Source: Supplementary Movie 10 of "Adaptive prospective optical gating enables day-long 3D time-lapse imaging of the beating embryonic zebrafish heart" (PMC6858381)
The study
The authors develop light sheet microscopy methods for 3D time-lapse imaging of the beating heart in living zebrafish embryos. Brightfield images of the heartbeat are used to trigger each fluorescence image at one chosen phase of the beat, so the beating motion is removed.

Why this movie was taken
To compare two imaging protocols on hearts carrying myl7:mKate-CAAX, a light-sensitive red fluorophore marking cardiomyocyte membranes (shown in grey; signal described as strongest in the ventricle). In the retrospective-type protocol, the 561 nm laser stays on throughout each z-stack, mimicking the light that method needs; the frames kept are still triggered at one heart phase. In the adaptive prospective protocol, the laser is pulsed, with one 15 ms image per plane. Each stack has about 140-150 planes, 1 µm apart, taken every 5 min; frames are probably maximum intensity projections. No brightness correction was applied. One fish represents each protocol. Text cards introduce sections, the first naming retrospective gating; the order of later sections is inferred. A clock shows hours and minutes. Exact fish age (probably about 3 days) and scale are not given for this movie.

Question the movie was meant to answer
How does the mKate signal in the heart behave over repeated stacks under each protocol?

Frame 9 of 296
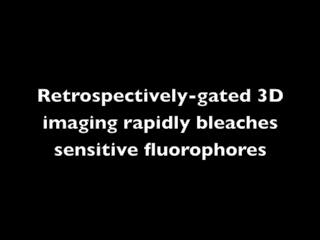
The system is the beating heart of a living zebrafish embryo, probably about three days old. At that age a thin-walled atrium fills with blood and passes it through the atrioventricular canal to the thicker ventricle, which ejects it into the outflow tract, typically two to three times a second. The myl7 promoter restricts mKate to cardiomyocytes, and the CAAX tail is lipid-modified so that the protein anchors in their membranes; the signal should therefore outline the muscle wall, most strongly in the ventricle.

Brightness reflects a balance: cardiomyocytes make, mature and degrade mKate, while excitation can irreversibly destroy its chromophore. Maturation of new red protein generally takes tens of minutes or more, so intense light repeated every 5 min could outpace replacement. The experiment probes that balance by changing the light dose. Fading alone would not show that cardiomyocytes are dying or losing membrane, although excited fluorophores can generate reactive oxygen that stresses cells.

No heart is visible yet, so its starting state cannot be judged. The card announces the continuous-laser protocol and claims that it rapidly bleaches sensitive fluorophores; that is the authors' conclusion, still to be tested against the mKate signal in the coming frames.

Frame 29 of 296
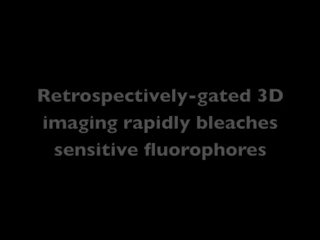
The heart has still not come into view, so this interval tells us nothing about the cardiomyocytes or their mKate; only the title card is dimming, an editing fade that must not be read as bleaching.

When the ventricle appears, its first stack will serve as the reference for this fish, although even that stack may already have lost some signal, because under continuous 561 nm light every plane is exposed while its neighbours are being collected along the sheet's thickness. If bleaching dominates, the membrane signal should fall stack by stack throughout the illuminated muscle while the chamber keeps its shape. Loss of cells or a collapsing wall would instead change the outline or leave local gaps. Those are predictions, not yet observations.

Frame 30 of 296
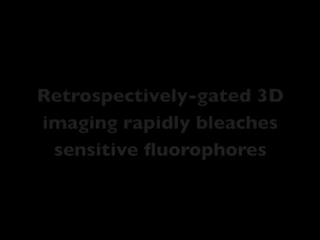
The heart is still out of view, so nothing can be said yet about its cardiomyocytes or their mKate; only the title card has dimmed further, and even with the brightness raised no trace of ventricle or atrium shows behind it.

One point will help in reading the first stacks. mKate-CAAX is held in each cardiomyocyte's own membrane, where it can probably diffuse within that cell but cannot readily pass to a neighbour. Because the scan exposes nearly the whole muscle wall, there should be little unbleached protein nearby to refill it, so any recovery between stacks would have to come mainly from newly made or newly matured mKate, or from molecules returning from a reversible dark state. That is an expectation, not something this movie has shown so far.

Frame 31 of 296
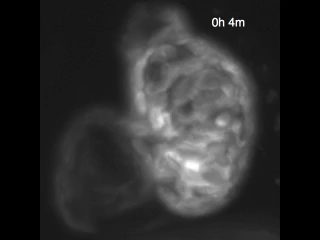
The ventricular cardiomyocytes now show strong membrane mKate, giving the reference for this fish: a closed, egg-shaped ventricle with a continuous outer wall. Bright strands and ridges separate darker pockets inside that outline, a pattern that fits early trabeculae, the muscle ridges that in other zebrafish start to form around 60 hours after fertilization (PMC5477525), although overlapping membranes in a projection could exaggerate it. The atrium beside it is a much fainter, thin-walled sac, and the dim extension at the opposite end is probably the outflow tract. The atrium's thinner muscle, and possibly weaker expression, would explain its low signal.

A few patches within the ventricle are far brighter than their neighbours. They may be cells expressing more mKate, folded or stacked membranes, or rounded cells; one stack cannot separate these.

The clock reads 4 min, which matches the roughly 240 s that one continuous-laser stack takes in the paper's supplement. This is therefore probably the first stack, dimmed only by bleaching during its own acquisition. No trend can be judged yet.

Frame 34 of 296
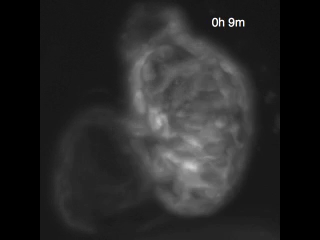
The cardiomyocytes have lost a visible share of their fluorescent mKate within one 5 min interval. Outer wall, inner strands and bright patches all dim together, while the ventricle keeps its closed outline and size and the faint atrium stays in place. That fits the bleaching prediction: light destroys chromophores throughout the exposed muscle faster than maturing mKate can replace them. Reversible dark states could contribute, and one step does not make a trend. Nothing here suggests that cells or membrane were lost. The brightest patch was probably near saturation at first, so its true loss may be larger than it looks.

The mid-ventricular interior also changes pattern: a dark pocket is no longer distinct and an oblique bright strand now stands out, while the patches on either side hold position. Trabeculae are unlikely to rebuild this much in 5 min. More probably, the muscle was caught at a slightly different point of contraction, or uneven fading let membranes at another depth dominate the projection.

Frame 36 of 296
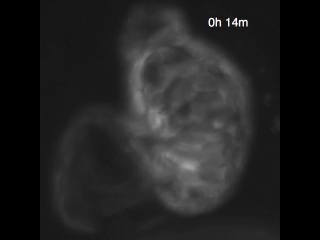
The ventricular cardiomyocytes lose mKate signal for a second interval running, so the fall now looks like a trend. Wall, inner ridges and bright patches dim again, leaving a little under 60% of the first stack's mean signal, with no recovery in the time between stacks. That favours cumulative chromophore destruction; slowly recovering dark states could still contribute. If new mKate is maturing, it is not keeping up. The ventricle keeps its size and closed wall, so the muscle itself appears to be intact. The atrial rim looks nearly unchanged only because it began so faint: it has lost about a third of its signal since the first stack, not far short of the ventricle's share, so its chromophores are being destroyed too.

The oblique mid-ventricular strand that stood out 5 min ago has gone, while the brightest patches below it and near the atrial junction hold position, and a dark pocket is again distinct higher in the chamber. Such a rapid reversal argues against trabecular remodelling. It also weakens my uneven-fading explanation: probably some planes of the previous stack caught the wall at a slightly different point in the beat.

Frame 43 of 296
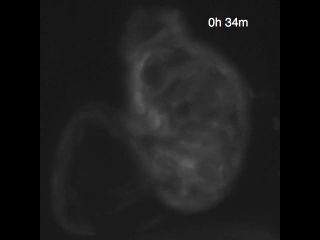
The ventricular cardiomyocytes keep losing fluorescent mKate through each of the next four stacks, with no rebound between them, and are down to about 30% of their starting signal. Loss this sustained strengthens the case for cumulative, irreversible chromophore destruction. If new mKate is maturing, as it could begin to over 20 min, it is far too little to offset the damage.

The muscle itself holds its form. The ventricle stays closed and similar in size, and its larger dark pockets and brightest patches keep their places, so the fading is not explained by cells dropping out or the wall collapsing. Heart function cannot be judged from one phase of the beat.

The loss is not perfectly even: the atrium-facing wall still has about half of its starting signal, while the opposite wall and the lower mid-ventricular patch, once by far the brightest, have fallen to about 30% and the patch now barely exceeds that wall. Light dose or membrane overlap may differ with depth. The fine inner ridges are becoming hard to trace. The atrium has faded in step with the ventricle, leaving mainly a faint rim.

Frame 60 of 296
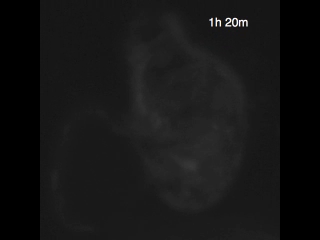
The ventricular cardiomyocytes have now lost most of their fluorescent mKate, with only about 12% of the starting signal left after about 46 more minutes of stacks and no lasting recovery. The share lost per stack has itself shrunk, from roughly a quarter at first to about a tenth by 45 min. A single pool of identical chromophores bleached by equal doses would lose a constant share, so some mKate is probably less exposed or more resistant, or a little new mKate or steady autofluorescence is mixed in. New mKate has had time to begin replacing what was lost, yet the signal has not settled at a level well above background, so any supply is small at this light dose.

What survives longest is the atrium-facing wall, the junction patch and the lower mid-ventricular patch, where membrane began brightest. The inner ridges have nearly vanished, but this does not show trabeculae regressing, because the ventricle still traces a closed outline of similar size and the remaining landmarks hold their places. The atrium is down to broken traces of its rim, most likely unseen wall rather than real gaps. Gross shape can still be followed, but subtle injury can no longer be judged.

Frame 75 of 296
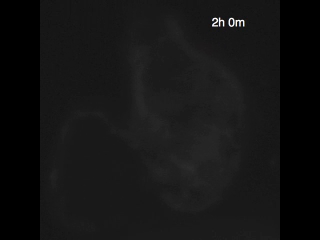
The cardiomyocytes lose a little more fluorescent mKate over these 40 minutes, but the absolute fall is now small, from about 12% to 9-10% of the starting signal, because few working chromophores remain. The residue still follows the muscle walls, so it is probably mostly mKate rather than general autofluorescence. It may include a small supply of newly matured protein approaching balance with bleaching, but dim time points this close to background cannot separate that from a slow final decay.

With contrast raised, the ventricle keeps its outline, size and lower mid-ventricular patch, and the atrium shows a thin, nearly continuous arch running into the atrioventricular junction. This supports reading the earlier rim breaks as unseen wall. The atrial rim has hardly dimmed since about 1 h 15 min and now approaches the ventricular wall in brightness, so the ventricle's initial advantage has shrunk, perhaps through unequal light dose or replacement, or because both are near background. Patchy interior signal is too weak to show trabecular change.

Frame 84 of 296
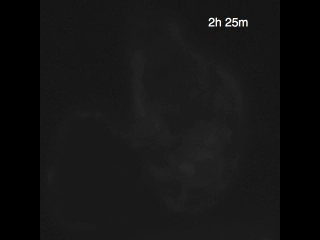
The cardiomyocytes are still losing fluorescent mKate over these 25 minutes, gradually and with no rebound. This weakens the idea I raised last time that newly matured protein had nearly balanced bleaching: any supply is still smaller than the loss, so the residue looks more like a slow final decay.

The weakest membrane disappears from view first. The haze across the upper ventricular cavity thins and the wall around the ventricle's rounded end breaks up, while the atrium-facing wall, junction region and lower mid-ventricular patch remain traceable. An inward strand, probably a trabecular ridge, stands out more as its surroundings fade. Where it meets the outer wall, a notch gradually becomes a gap. Because nearby landmarks hold their places, this is most likely wall signal dropping below detection, with compression exaggerating the break; a rupture is unlikely, but slight local bending cannot be excluded. The atrial arch dims without clearly changing shape.

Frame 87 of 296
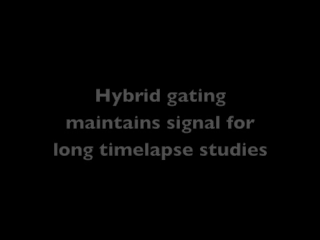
The first fish's heart has gone from view, so its cardiomyocytes give no new evidence here. When last seen at 2 h 25 min, they still held a trace of working mKate in recognisable ventricular and atrial walls; the present darkness is an edit, not a final loss of signal. We therefore never learn whether that muscle could have rebuilt its mKate once the light stopped, which would have been the cleanest sign that the cells were still healthy.

The card claims that "hybrid gating", presumably the pulsed-laser protocol, maintains signal; this is again the authors' conclusion. A second fish should follow. If each stack destroys few chromophores, continuing myl7-driven synthesis could hold membrane mKate steady or even raise it, and trabeculae could be followed for longer. Because this is a different animal, its change relative to its own first stack will say more than its absolute brightness.

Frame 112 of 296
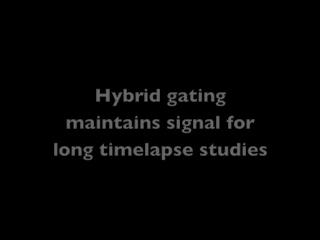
The second fish's heart has not yet come into view, so its cardiomyocytes and their mKate cannot be judged; only the title card has brightened and is now fading, which is editing.

The light dose sets what to expect. With one 15 ms pulse per plane, a stack of about 140 planes lights the muscle for roughly 2 s in total. The continuous protocol keeps the laser on for a stack of about 240 s, so at equal laser power the pulsed heart should receive more than a hundred times less light per stack. The paper's supplement lists 0.0025 J against 0.29 J per stack; neither figure is a measurement from this movie.

If bleaching then becomes slow, cardiomyocyte biology should start to show: myl7-driven synthesis, membrane turnover, growth and trabecular change. A steady signal would mean that mKate supply roughly matches its loss, not that no bleaching occurs.

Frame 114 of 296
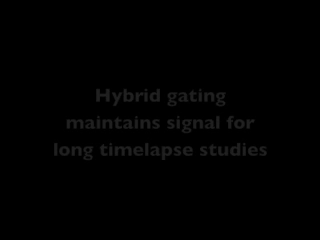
The second fish's heart is still out of view, with no trace of muscle wall behind the dimming title card even when brightened, so this interval adds nothing about its cardiomyocytes or their mKate.

When the ventricle appears, one distinction will matter. Synthesis or bleaching should change membrane brightness broadly across the muscle while its landmarks stay put. Real remodelling should be local and should build over many stacks: in other zebrafish studies, cardiomyocytes leaving the outer wall to seed trabeculae, and the ridges then extending, take hours. A ridge that shows up in one stack and is gone in the next is more likely a slip in the captured beat phase, as I suspected in the first fish. These are expectations for a heart not yet seen.

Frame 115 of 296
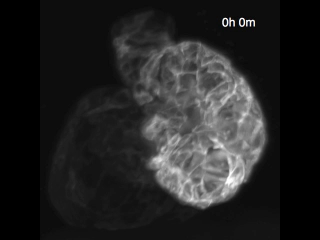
The second fish's ventricular cardiomyocytes now show strong membrane mKate at 0 h 0 min, giving this fish its own starting reference. The ventricle is a closed, rounded chamber. Over much of its upper and outer wall, thin bright borders enclose dimmer polygons, probably individual cardiomyocytes meeting edge to edge. Nearer the rounded end, thicker bars branch, arch and cross darker pockets, which fits a trabecular network, although the projection also overlays front and back walls. This heart may be more trabeculated than the first, or simply better resolved.

The atrium is a large, very faint sac with a thin rim, apparently well filled at the captured phase. Lobed bright muscle faces it where the atrioventricular canal should lie, and a dimmer barrel at the other end is probably the outflow tract.

The brightest patch, on the far side of the trabecular region, the polygonal borders and the crossing bars are useful landmarks for separating bleaching from remodelling. No trend can be judged yet.

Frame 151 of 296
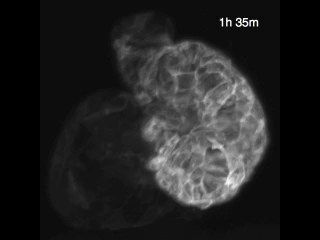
The second fish's ventricular cardiomyocytes keep over 90% of their fluorescent mKate through 95 minutes of stacks, whereas the first fish had lost most of its signal by a similar time. Beneath jumps of up to about a tenth between stacks, shared by ventricle and atrium and so probably variation in light or exposure, the muscle dims by roughly 5% per hour, and the brightest patch softens. The lower light dose is the likely reason for the slow loss, though one fish per protocol cannot exclude differences in expression, and the signal alone cannot show how much new mKate is being added.

With landmarks preserved, slow local change becomes readable. In the trabecular region, the dark space beneath a bright bar deepens early and persists, the band beside it broadens, and a nearby strand junction gradually becomes a rounder closed outline. Above the bar, toward the outer curvature, a hazy area darkens into a pocket, mostly within the first hour. Higher in the wall, one cell-like polygon's faint lower border sharpens slightly. Changes that persist across stacks make a single mistimed beat unlikely. They may reflect cardiomyocytes shifting shape or trabeculae rearranging, but slow drift in filling, tilt or captured phase remains possible. No cell is clearly seen leaving the wall.

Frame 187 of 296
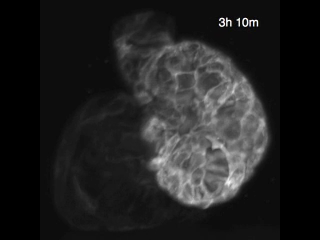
The second fish's ventricular cardiomyocytes lose only a little more membrane mKate through 3 h 10 min, about 5% on average compared with the first 95 minutes once stack-to-stack jumps are evened out, with the brightest patch fading a little more. Whether the slow loss reflects gentle bleaching alone or bleaching partly offset by newly matured protein cannot be told from brightness; either way, this muscle loses far less per stack than the first fish's did.

Within the muscle, the curved bar, the striped pocket beside it and the small closed outline persist, so the trabecular network is not being broadly rebuilt. The dark pocket above the bar, toward the outer curvature, changes little in depth but takes on a rounder outline, clear from about 2 h 40 min. This could be a space between ridges or a cell changing shape or depth; a projection cannot tell which.

The atrium's outer wall also moves inward from about 2 h 10 min, toward the ventricle, while the ventricle's outline barely changes. Less atrial filling or a slow slip in the captured phase is more likely than lost tissue. That keeps phase drift possible for the ventricular changes too, although their local nature argues against it as the sole cause.

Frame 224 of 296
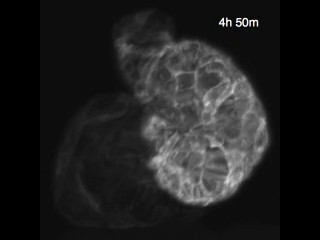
The second fish's ventricular cardiomyocytes still carry strong membrane mKate at 4 h 50 min, a little over 80% of the start, fading slowly across the wall and more clearly in the once-brightest patch. Destruction and turnover therefore still exceed replacement, by a small margin per stack. The patch's larger loss may reflect membranes unstacking or a cell shifting in depth as well as bleaching.

Change stays local. Beside the striped pocket, the small closed outline gradually loses its round shape: its far border weakens and the border shared with the pocket straightens. Higher in the wall, an elongated, cell-like loop becomes more sharply outlined and the dark space beside it deepens, while the neighbouring polygon barely changes. Cardiomyocytes are probably reshaping or shifting depth, but no cell clearly leaves the wall or divides.

The rounder pocket above the bar stays about as dark against its lower border, although the tissue above it becomes more mottled, so a space between ridges remains possible. The atrium's outer wall edges slightly further inward until about 4 h and then holds, while an inner fold also shifts inward; changing filling or phase drift remains possible.

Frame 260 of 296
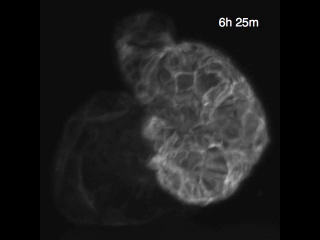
The second fish's ventricular cardiomyocytes still carry ample membrane mKate at 6 h 25 min, after far more stacks than nearly emptied the first fish. The wall and lower muscle dim at the same slow pace as before, near 5% of the starting signal per hour, so the loss is neither levelling off nor speeding up.

The clearest local change is at the bar capping the striped pocket. Its broad, wedge-like extension shrinks over roughly the first 45 minutes, leaving a narrow, bright arc that then persists. The pocket and its stripes stay in place, so a ridge or cell edge probably narrowed, tilted or shifted depth; true trabecular remodelling is possible but unproven. Beside it, the former closed outline loses more of its inner border. Toward the outer curvature, the round pocket becomes mottled and less distinct from about 5 h 25 min, which weakens the idea of a widening space between ridges. Higher up, the polygon persists and its lower border sharpens, while the elongated loop looks narrower.

The atrium's inner fold becomes more upright, its lower end shifting outward, while the outer wall stays put, so the earlier inward drift does not continue; folding, filling or captured phase may be changing. No division or cell loss is evident.

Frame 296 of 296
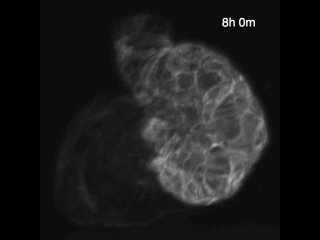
The second fish's ventricular cardiomyocytes still carry clear membrane mKate at 8 h, about two thirds of what they began with, after a loss that has stayed near 5% of the starting signal per hour throughout. In the first fish, most signal was gone within about an hour. Lower light dose remains the likeliest cause, with one fish per protocol.

The mottled pocket toward the outer curvature regains a smooth, rounded lower border from about 6 h 55 min, and parallel stripes then multiply and sharpen across its upper part. This partly revives the idea of a space opening between ridges, although a shift in membrane depth fits too. Below the long-lived polygon, another cell-like outline emerges gradually, while the elongated loop fades. The striped pocket keeps its stripes, but its atrium-facing border becomes more bowed.

Such local, gradual changes suggest cardiomyocytes slowly reshaping within a stable muscle network. The atrial folds blur as they dim, while its rim holds. No division, delamination or cell loss is evident.

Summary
Embryonic zebrafish cardiomyocytes make mKate-CAAX from the myl7 promoter and anchor it in their membranes, outlining the thick ventricle and thin atrium. Brightness depends on supply of mature mKate against its turnover and destruction by light.

Under continuous light, the first heart was bright in its first stack, at 4 min. Its ventricular cardiomyocytes lost about a quarter of their signal by the next stack, half within about 20 min and nearly 90% by 1 h 20 min, keeping only traces of wall at 2 h 25 min. The atrium faded alongside. The ventricle kept its closed outline, so bleaching explains the loss better than cell death or collapse.

Under pulsed light, the second heart's ventricular cardiomyocytes lost only about a third over 8 h, at a nearly constant pace. Cell borders and probable trabecular ridges stayed visible. A few outlines and pockets changed locally while the wider muscle network persisted, suggesting slow cell reshaping or shifts in depth. No division, delamination or cell loss was evident. Captured at one phase, neither movie section reports heart function, and an intact outline does not mean a healthy heart: a card in the companion Supplementary Movie 9 states that after 20 retrospective stacks a heart is sluggish and arrhythmic with reduced ejection fraction.

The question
The membrane mKate falls quickly under continuous light (frames 31 to 84) and slowly under pulsed light (frames 115 to 296). The second fish at 8 h still carries far more usable signal than the first at 2 h 25 min, after over three times as many stacks. By the supplement's figures, each continuous stack delivers about 0.29 J and each pulsed stack about 0.0025 J, so the second heart's whole 8 h (about 0.24 J) holds less light than one continuous stack. Its total loss, about a third, is close to the first heart's loss over one interval, about a quarter. Bleaching by dose alone could therefore explain most of the difference, if display brightness is roughly proportional to signal. The answer is still partial: there is one fish per protocol and expression may differ. The pulsed signal is well preserved, but not constant, and the movie does not separate slower bleaching from replacement by new mKate.

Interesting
1. Parallel stripes persist in a lower ventricular pocket (frames 115 to 296) and become more numerous in another toward the outer curvature by 8 h. In the lower pocket their spacing is about half the width of a cell-like polygon, probably several micrometres and so too coarse for single sarcomeres. They could be membrane folds or fine ridges. I am sure of the stripes, unsure of their nature. Unprojected planes with a sarcomere marker, at several beat phases, would test this.

2. One cell-like polygon keeps its shape for 8 h while another outline emerges below it and an elongated loop nearby fades. In older larvae, cardiomyocytes entering the trabecular layer change shape while those staying in the compact layer do not (PMC7000217), so neighbours here may differ in the same way. Confidence is moderate for the change, low for the cause. Mosaic labelling and 3D tracking would separate reshaping from depth shifts.

3. The second fish's atrial wall moves slightly inward, mostly between about 2 and 4 h, and its inner fold shifts, while the ventricle barely changes size. Atrial filling may have fallen, or captured phase drifted. Confidence is moderate for the shift, low for the cause. Chamber volumes across whole beats, with blood flow and unlit controls, would test it.

